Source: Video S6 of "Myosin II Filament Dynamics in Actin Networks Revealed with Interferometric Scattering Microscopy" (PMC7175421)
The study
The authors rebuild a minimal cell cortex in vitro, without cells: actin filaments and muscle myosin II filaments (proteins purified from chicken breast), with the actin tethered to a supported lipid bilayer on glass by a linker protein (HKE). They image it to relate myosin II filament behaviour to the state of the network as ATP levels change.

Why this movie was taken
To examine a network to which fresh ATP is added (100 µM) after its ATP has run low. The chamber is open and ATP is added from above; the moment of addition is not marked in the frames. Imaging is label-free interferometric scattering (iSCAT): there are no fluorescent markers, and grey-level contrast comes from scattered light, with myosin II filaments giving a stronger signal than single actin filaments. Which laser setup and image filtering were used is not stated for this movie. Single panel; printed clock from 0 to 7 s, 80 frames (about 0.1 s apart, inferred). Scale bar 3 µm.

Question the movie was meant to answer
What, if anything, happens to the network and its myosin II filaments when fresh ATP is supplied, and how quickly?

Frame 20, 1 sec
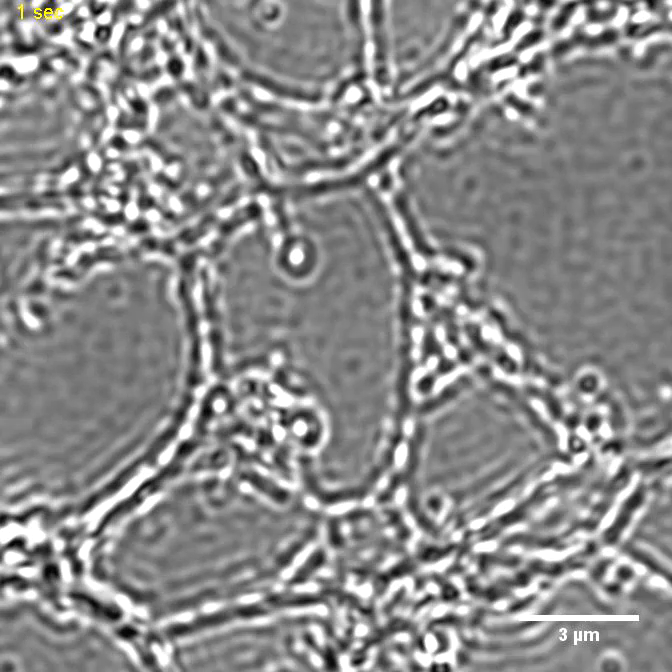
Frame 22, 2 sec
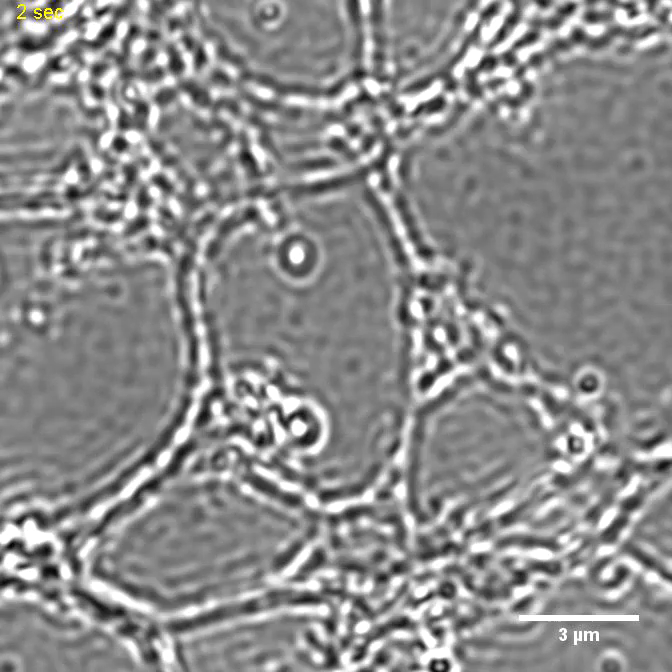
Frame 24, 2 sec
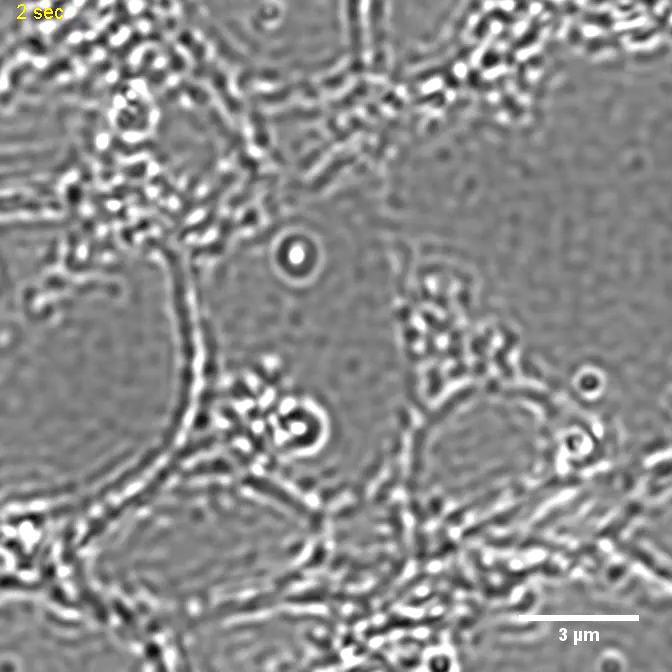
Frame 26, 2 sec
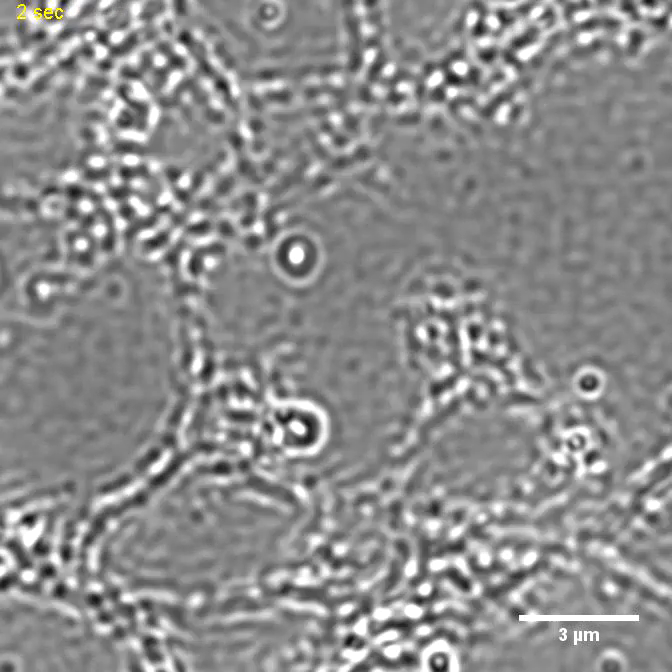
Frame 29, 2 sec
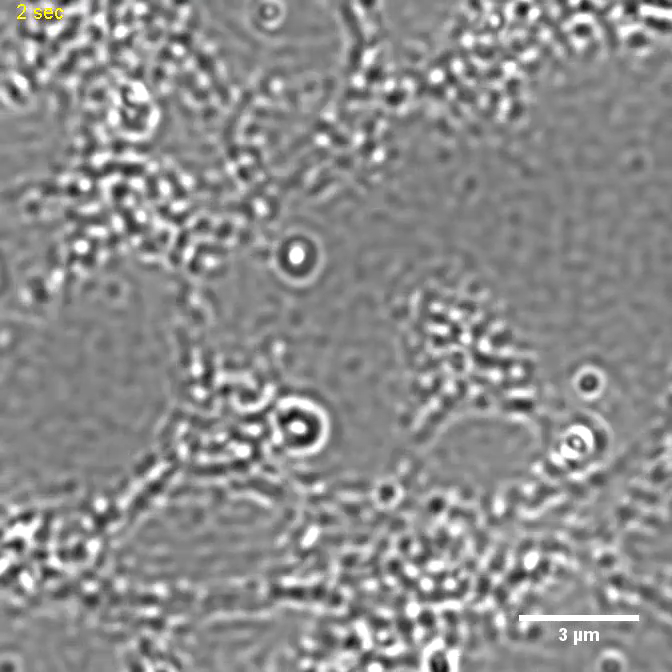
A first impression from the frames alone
A freed bundle's end retreats faster than single-filament sliding predicts. Seen: the bundle thins to a taper at its upper end and its visible end retreats roughly 2 µm in about 0.2 s (earlier estimate, coarse timing), while nearby membrane particles stay put. This exceeds the 1.4 µm/s or so cited in the notes for one filament at 100 µM ATP. Inference: elastic energy stored during ATP run-down could be released; telescoping motor units in series or loss of the bundle along its length could also produce it. The receiving cluster gains no scattering, so an apparent retreat by a travelling disassembly front is a serious alternative.

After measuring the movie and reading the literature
A dissolving actin link lets neighbours move apart
When fresh ATP reaches a starved actin–myosin web, one strand fades along its whole length within about 0.2 s and the two structures it joined move apart by about 0.9 and 0.3 µm; the apparent very fast retreat of its end is mostly fading, and whether stored tension drove the separation is untested.

Myosin II starved of ATP holds actin in bundles strung between clusters; fresh ATP should free it. The first reader saw one bundle's end retreat about 2 µm in 0.2 s and asked whether elastic energy was released.

Three limits come first. This is one link: of seven trackable links, only this one separated its ends. No other movie repeats ATP re-addition. And nothing here separates passive recoil from renewed motor pulling.

The bundle does vanish. It is whole in frame 22, beaded in 23 and nearly gone by 25, while specks on the membrane stay still. But the retreat of its end is not a sound speed. All ten positions along it reach half contrast in frame 23 or 24, in no order, and the 'tip' moves by over 2 µm with the cut-off chosen. The strand mostly fades. The comparison with single-filament sliding fails, and would not be decisive anyway, because motor units in series add their speeds.

Slower motion is real. The cluster, still until frame 20, moves away from the lost link at up to 2.1 µm/s and stops after about 0.7 s: 0.88 µm at its top, 0.57 in the middle, 0.40 below. The structure above the node goes the other way by 0.33 µm over the same steps. Three template sizes agree. Only 17 of 430 points elsewhere moved more than 0.4 µm, and none in quiet or late windows.

Several measurements count against a simple spring. The upper side was drifting from frame 18, before the break. The cluster's speed peaked one or two frames after the steepest loss. A lower-left bundle moved about 0.6 µm without a comparable break, and the right vertical link's ends moved inward as it faded slowly. Some single-step match scores overlap the null. The other links did not vanish abruptly, so they test recoil only weakly.

I judge fading the main cause of the apparent retreat (85%), loss of a tension-bearing link the cause of the separation (65%), and mainly stored elastic tension 40%.

The paper reports myosin release and reversibility; in the passages and figures examined it gives no timing or recoil. The nearest result opened is laser-cut recoil of reconstituted bundles at 6-15 nm/s. What is new is one ATP-triggered example.

Decisive test: cut starved bundles without ATP, and add ATP while blocking force but not detachment, with sparse actin markers imaged faster than 100 Hz.

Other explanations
A. Active myosin shortening on renewed ATP, with tug-of-war resolved as the link goes. For: ATP has just risen; motion also occurs at a few other places (17 of 430 points >0.4 µm) and the right vertical link's ends move inward; motor units in series add speeds, so 2 µm/s is within reach although single filaments average 0.46 µm/s. Against: still cluster until f20, short-lived. About 40%.
B. Bundle material telescoping at 10 µm/s or more. For: one 23->24 patch matched at +32 px. Against: its correlation of 0.70 is at the null 95% (0.69), other patches scattered, no gain at the receiving end. About 8%.
C. Ordered disassembly front. Against: half-time frame 23-24 at all 10 positions, no order; a front faster than the frame rate is not excluded. About 10%.
D. Flow, drift or template aliasing. For: some single-step correlations (0.76-0.91) overlap the 0.75-0.89 null. Against: specks still, second-best peaks well below for the cluster, three template sizes agree, ends move oppositely. About 5-8%.
E. ATP front crossing the field. Against: plane explains 0.9% of half-time variance. About 3%.
B and C concern the fade, A the separation; the figures are not meant to add to one.

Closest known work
Nearest: PMC12802541 (opened by passages): laser-cut reconstituted actin bundles with non-muscle myosin 2 retract on both sides at 14.5 nm/s (NM2A) and 6.3 nm/s (NM2B), taken as tension. Same: both sides move away from a lost tensed bundle. Differs: laser rather than ATP, patterned anchors, non-muscle myosin, about 100 times slower. What is left as new: one ATP-triggered example, at 1-2 µm/s, without proof of stored tension.
PMC3545444 (opened by passages): myofilaments on membrane-bound actin; contraction at 0.1-1 µM ATP, none at 10-100 µM regenerated ATP. This bears against sustained contraction at 100 µM, but not against a transient as ATP rises.
PMC4709586 (opened by passages): actomyosin bundles deform a droplet interface that springs back on detachment; the interface recoils there.
PMC5067607 (opened by passages): active gels, ruptures under motor tension, spring model; no ATP-triggered cut in those passages.
PMC7846802 (opened by passages): states skeletal myosin II can rupture bundles; bundles split at 0.017 µm/s.
PMC7175421: source.

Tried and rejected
Tip tracking as speed: depends on threshold. Upper-bundle matches 23->24: at the null. ATP front: plane R2 0.009. Other links as replicates: of 8, horizontal top untrackable; left vertical shows +0.05 and +0.17 µm outward by f28; low left, diagonal, right vertical, bottom and cluster-to-ring do not separate (net zero or inward, the diagonal and bottom with poor correlations of 0.51 and 0.59). These links did not vanish abruptly in their fixed bands (cluster-to-ring not measured), so they are weak counter-tests rather than clean failures. Horizontal bundle jump of 4-5 px at 22->23: correlation 0.65-0.77 with close rival peaks, not used. topmid track failed (correlation 0.55). mmc6 and mmc10 as speed controls: unsuitable; mmc10's 99th percentile of 1.7 µm/s mixes single myosin filaments and mismatches. Contrast energy as mass: display saturated (about 5% of pixels early) and energy quadratic.

